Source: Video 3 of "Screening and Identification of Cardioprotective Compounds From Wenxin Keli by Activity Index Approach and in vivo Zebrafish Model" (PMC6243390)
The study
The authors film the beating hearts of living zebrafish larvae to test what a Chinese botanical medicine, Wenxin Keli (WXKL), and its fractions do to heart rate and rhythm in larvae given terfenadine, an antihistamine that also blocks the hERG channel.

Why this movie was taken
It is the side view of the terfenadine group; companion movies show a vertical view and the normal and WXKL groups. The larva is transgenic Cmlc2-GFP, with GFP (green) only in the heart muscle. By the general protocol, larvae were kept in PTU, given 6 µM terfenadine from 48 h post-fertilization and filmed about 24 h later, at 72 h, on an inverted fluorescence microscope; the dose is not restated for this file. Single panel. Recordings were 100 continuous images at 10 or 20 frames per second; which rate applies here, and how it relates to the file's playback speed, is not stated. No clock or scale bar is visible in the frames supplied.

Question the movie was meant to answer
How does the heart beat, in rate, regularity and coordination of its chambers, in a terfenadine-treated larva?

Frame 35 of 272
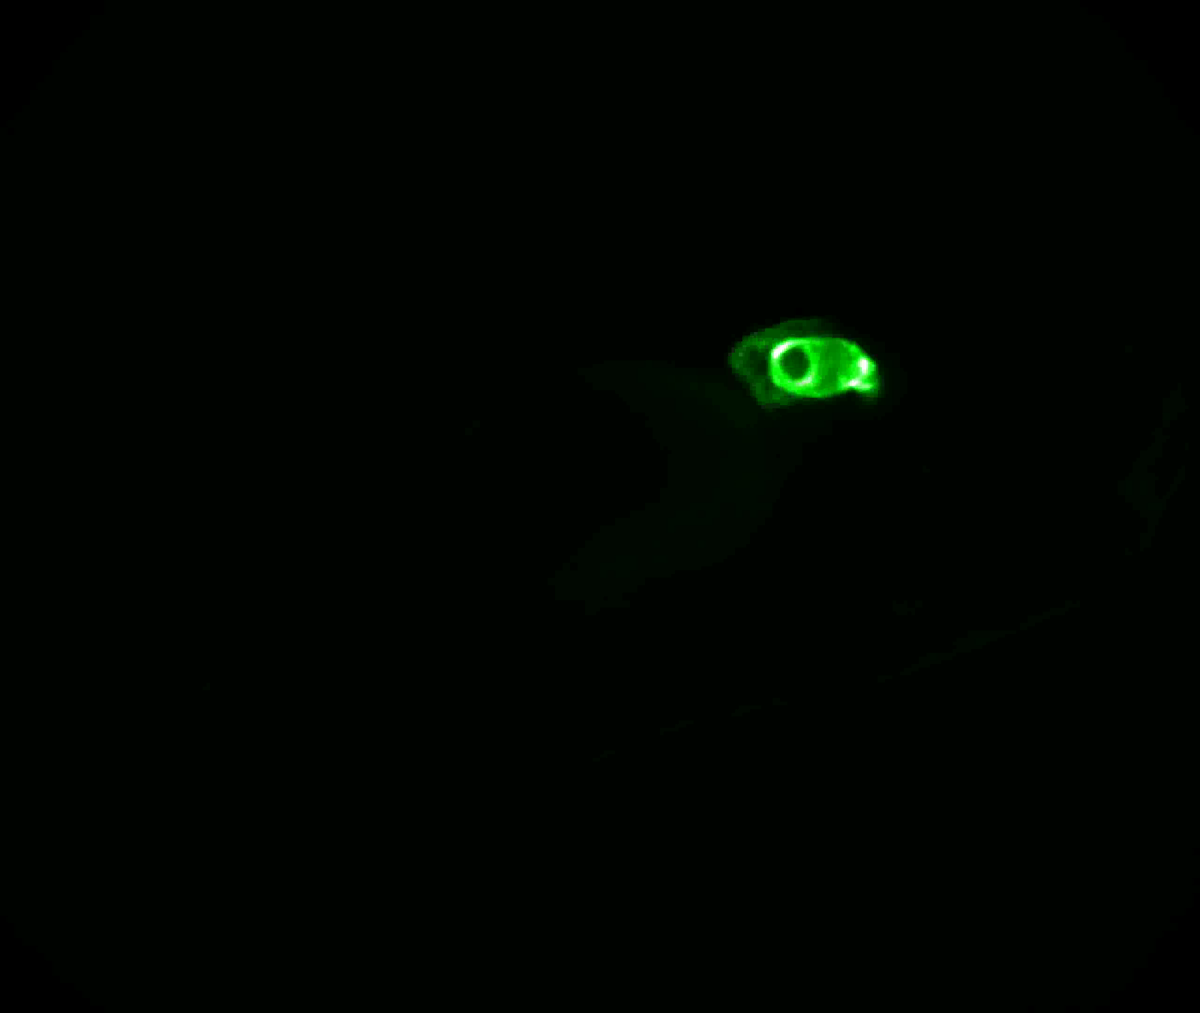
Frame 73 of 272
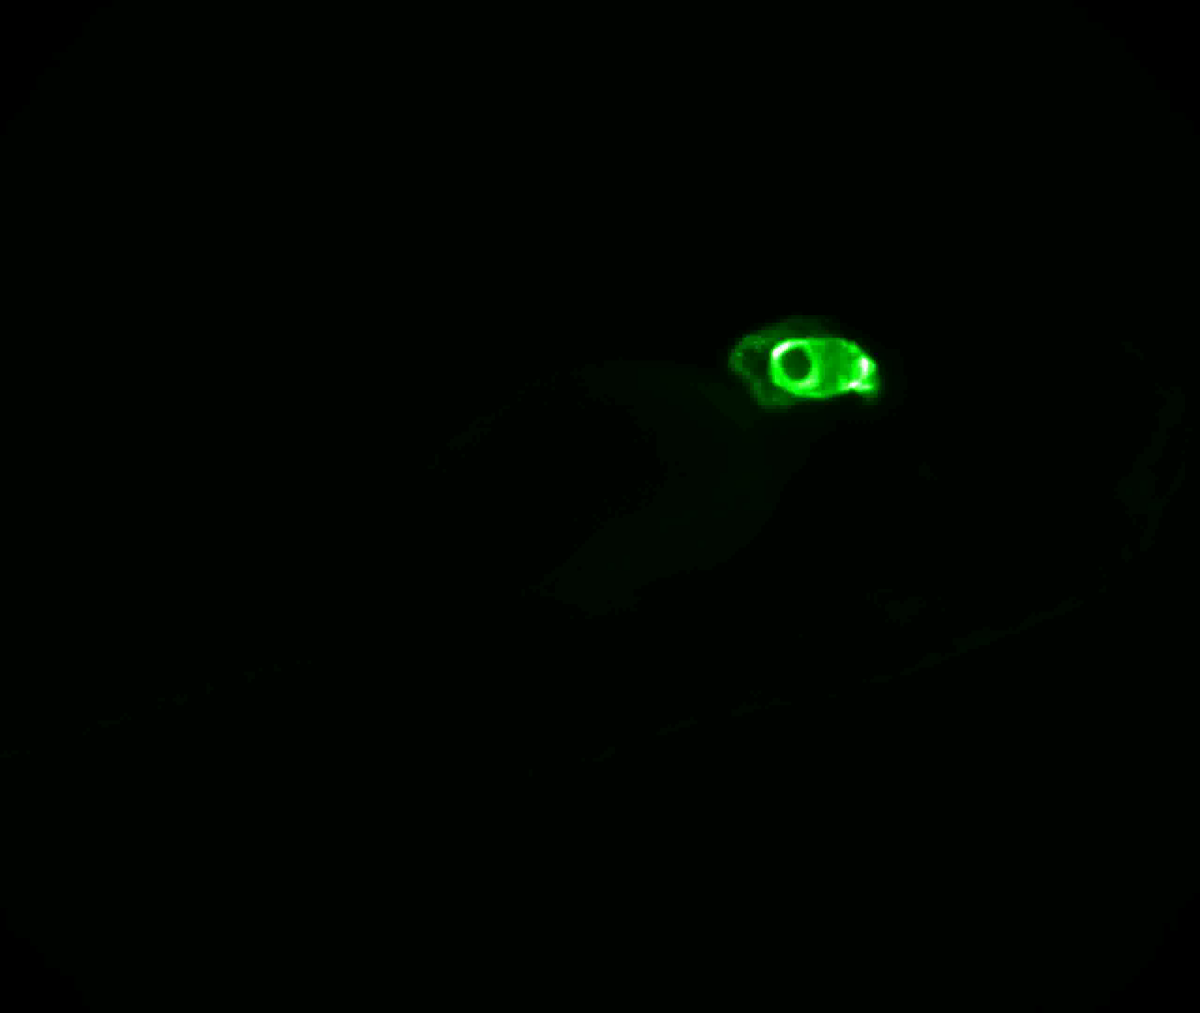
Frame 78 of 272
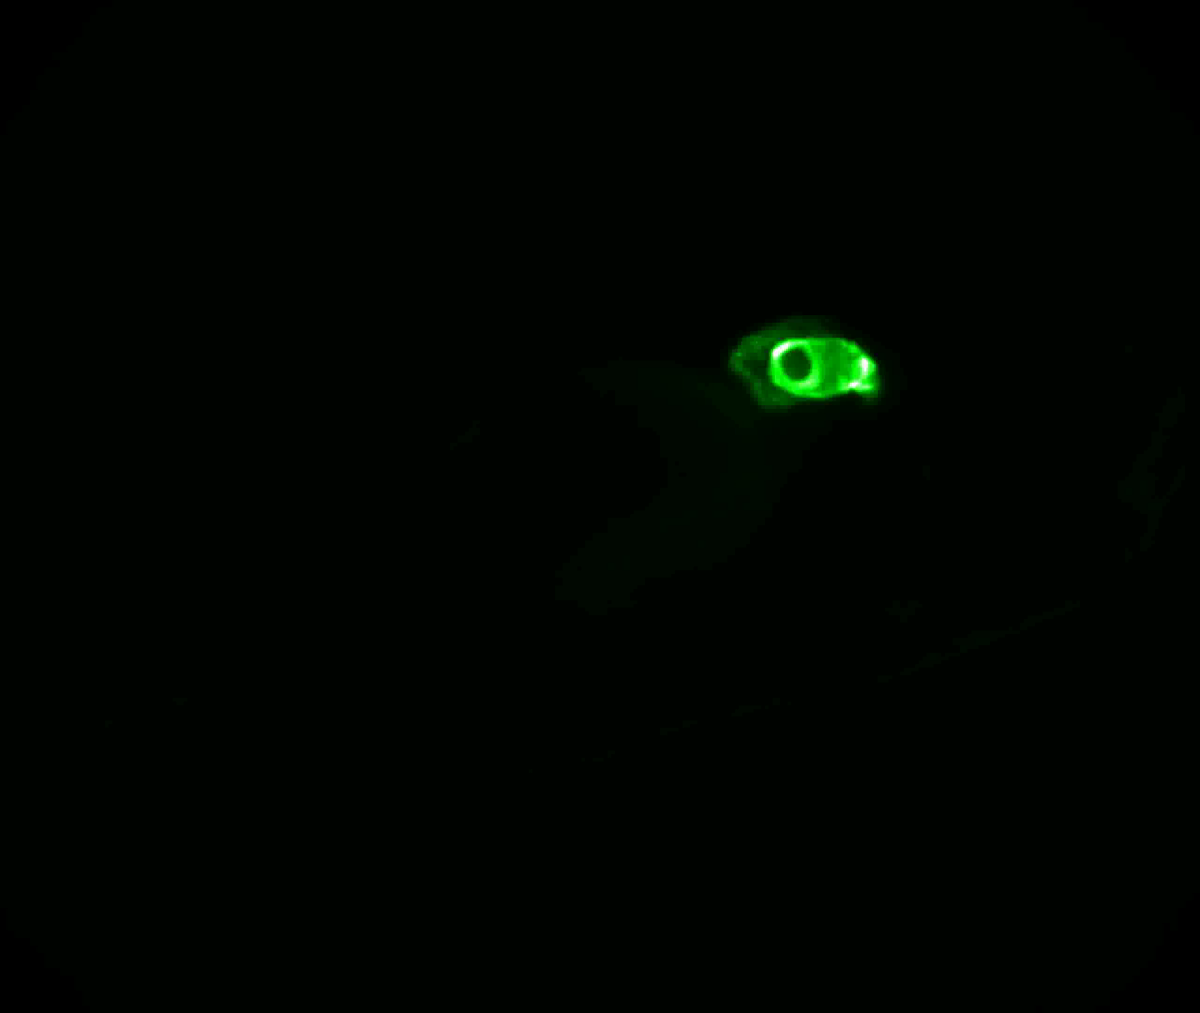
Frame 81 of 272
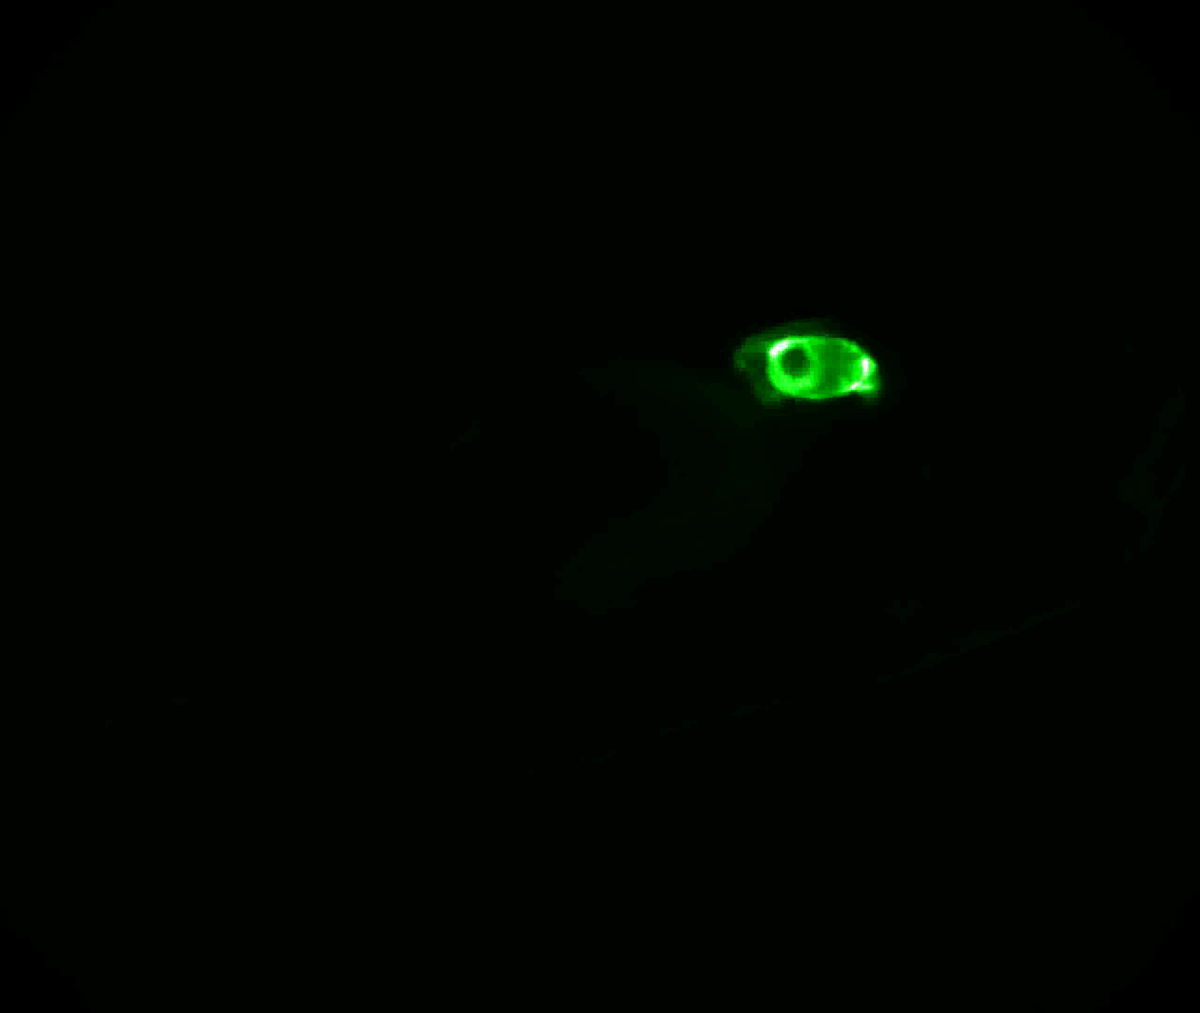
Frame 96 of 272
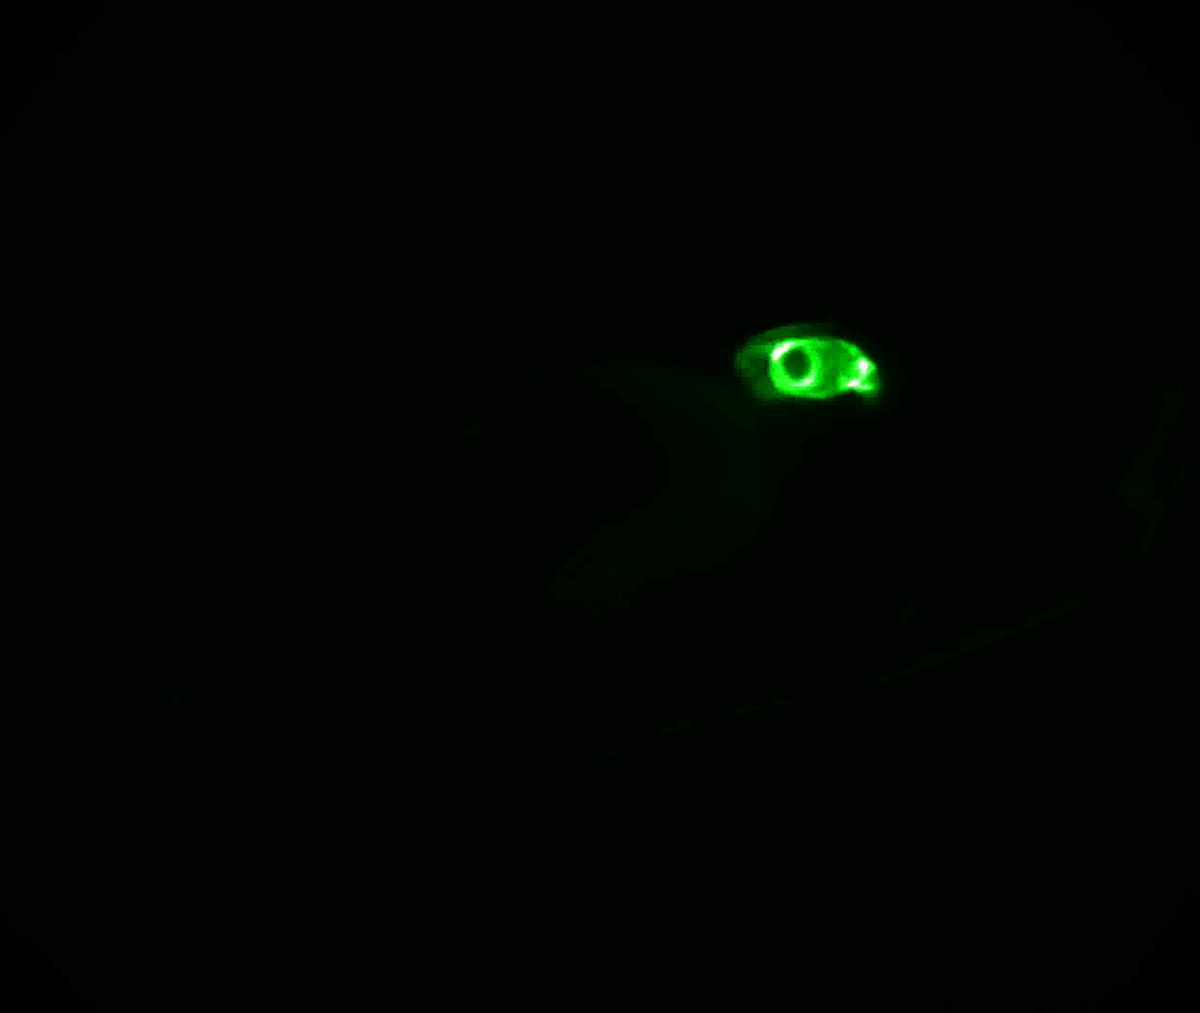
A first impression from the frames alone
Stable 3:1 response: one ventricular beat per three atrial beats. Seen: the atrium contracts in four groups of three (near 15/29/51, 81/95/117, 147/161/183, 210/225/246). The ventricle distends and then squeezes only after the first of each group. Established: hERG-type block is usually described as giving 2:1 block in larval zebrafish. Inference: a stable higher ratio suggests much longer ventricular refractoriness, or added conduction failure from block of other channels. The outcome could depend on dose or on the individual larva.

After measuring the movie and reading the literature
Three atrial squeezes, unevenly timed, per ventricular beat
In this one terfenadine-treated zebrafish larva the atrium shrinks 12 times for 4 large ventricular beats, but the three shrinkages per beat are unevenly spaced and it is untested whether the second is a real contraction, so this may be a variant of the well-known 2:1 heart block.

One test the claim needs could not be run: at this frame rate, without ECG or calcium, nothing shows whether every atrial collapse is a contraction.

The count of movements is right. In this one larva the atrium collapses 12 times in four groups of three. A large ventricular event accompanies 4 of the 12, always the first of a group. The ventricle is not still at the other eight: its middle brightens slightly, which I read as filling or displacement but did not test. The cycles are not copies.

The first reader missed that the three are unevenly spaced: 14, 22, 30 file frames, with 19 for 22 once. Plain 3:1 block of a steady atrium would give equal gaps. The second collapse always comes 14 frames after the first, as the ventricle relaxes.

Two readings remain. In one (55%), the second collapse is an early atrial contraction tied to the ventricular beat. Its radius change exceeds that of the first in 4 of 4 cycles, it resembles the third in pattern, and it is abrupt. In Video 4 none of three clear ventricular drops is followed by such a collapse. In the other (35%), the atrium empties passively into the relaxing ventricle, and the heart is in ordinary 2:1 block with gaps of 30-36 frames. Measurements leaning that way: the timing; a smaller intensity loss than the first collapse in 2 of 4 cycles; a pattern likeness that the first collapse partly shares; a different onset order; and a small passive dip in Video 5, about a tenth of the active beat at one edge.

The reader's inference of block is supported; much longer refractoriness is not required. The third beat fails about 13 images after a conducted one, and Video 4 seems to recover by about 20. That comparison is weak, since Video 4 also shows a brief ventricular shift at 191.

The paper reports AV block without a ratio and plots the pattern without comment: the middle Model trace of Fig. 3B very probably is this movie, and the top trace shows a similar triplet, by eye. Among the movies, the triplet is in 0 of 5 others, including the one other terfenadine recording.

The nearest known result is 2:1 block in terfenadine larvae, ratio 0.51 in 94%; ratios above 2.5 are recorded with other drugs. What is left as new is only the fixed, uneven triplet in this larva; its cause is untested.

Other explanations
1. Ordinary 2:1 block with E2 a passive emptying (about 35%). For: E2 at ventricular relaxation in 4 of 4; without E2 the atrial gaps are 36, 30, 36, 30, 33, 30, 36, nearly regular; Video 5 has a small atrial-roof dip about 10 frames after each atrial beat; different onset order. Against: E2 is full-size, while Video 5's passive dip at the right atrial edge is about a tenth of the active one (roof signal confounded by ventricle); no such collapse after 3 of 3 Video 4 drops.
2. Regular atrial rhythm with plain 3:1 block (under 5%). Against: unequal gaps in 4 of 4 cycles.
3. Dissociated chambers (about 3%). Against: fixed order and 14-frame gap in 4 of 4.
4. Splicing or sampling (about 2%). Against: non-identical cycles; pattern also in Fig. 3B. Small extra ventricular responses at E2/E3 are not excluded, because the ventricle is not still there.

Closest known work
Nearest opened: PMC8533351 (passages): 10 µM terfenadine for 24 h from 3 dpf, ventricle/atrium ratio 0.51 ± 0.11 in 94% of larvae, 2:1 block put down to refractoriness. Same drug and kind; here 4/12 = 0.33 by atrial collapses, or about 0.5 if E2 is passive. Left as new: only the uneven triplet with a fixed early second atrial event, in one larva.
PMC6243390 (source, passages): plots the pattern, says AV block, no ratio.
PMC3620317 (passages): terfenadine ECG, arrhythmia and AV block; no 3:1 in passages returned.
PMC10531093 (passages): AV ratio above 2.5 with MDPV or cocaine, binned as ventricular fibrillation.
PMC10126419, PMC8771564 (passages): AV block or escape rhythm, no triplet found.
PMC12785441, PMC13665193 (abstracts only): conduction block with other drugs.

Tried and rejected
Thresholded ventricle area broke up when the middle dimmed; regional intensity and atrial radius used instead. Video 4 ventricular width was noisy and drifting. Whole-heart area and radius in Video 5 mix chambers, so its passive dip is only roughly sized. Lag matching rejected a looped file. Onset order leans to different mechanisms for E2 and E3 but is too coarsely sampled to decide.

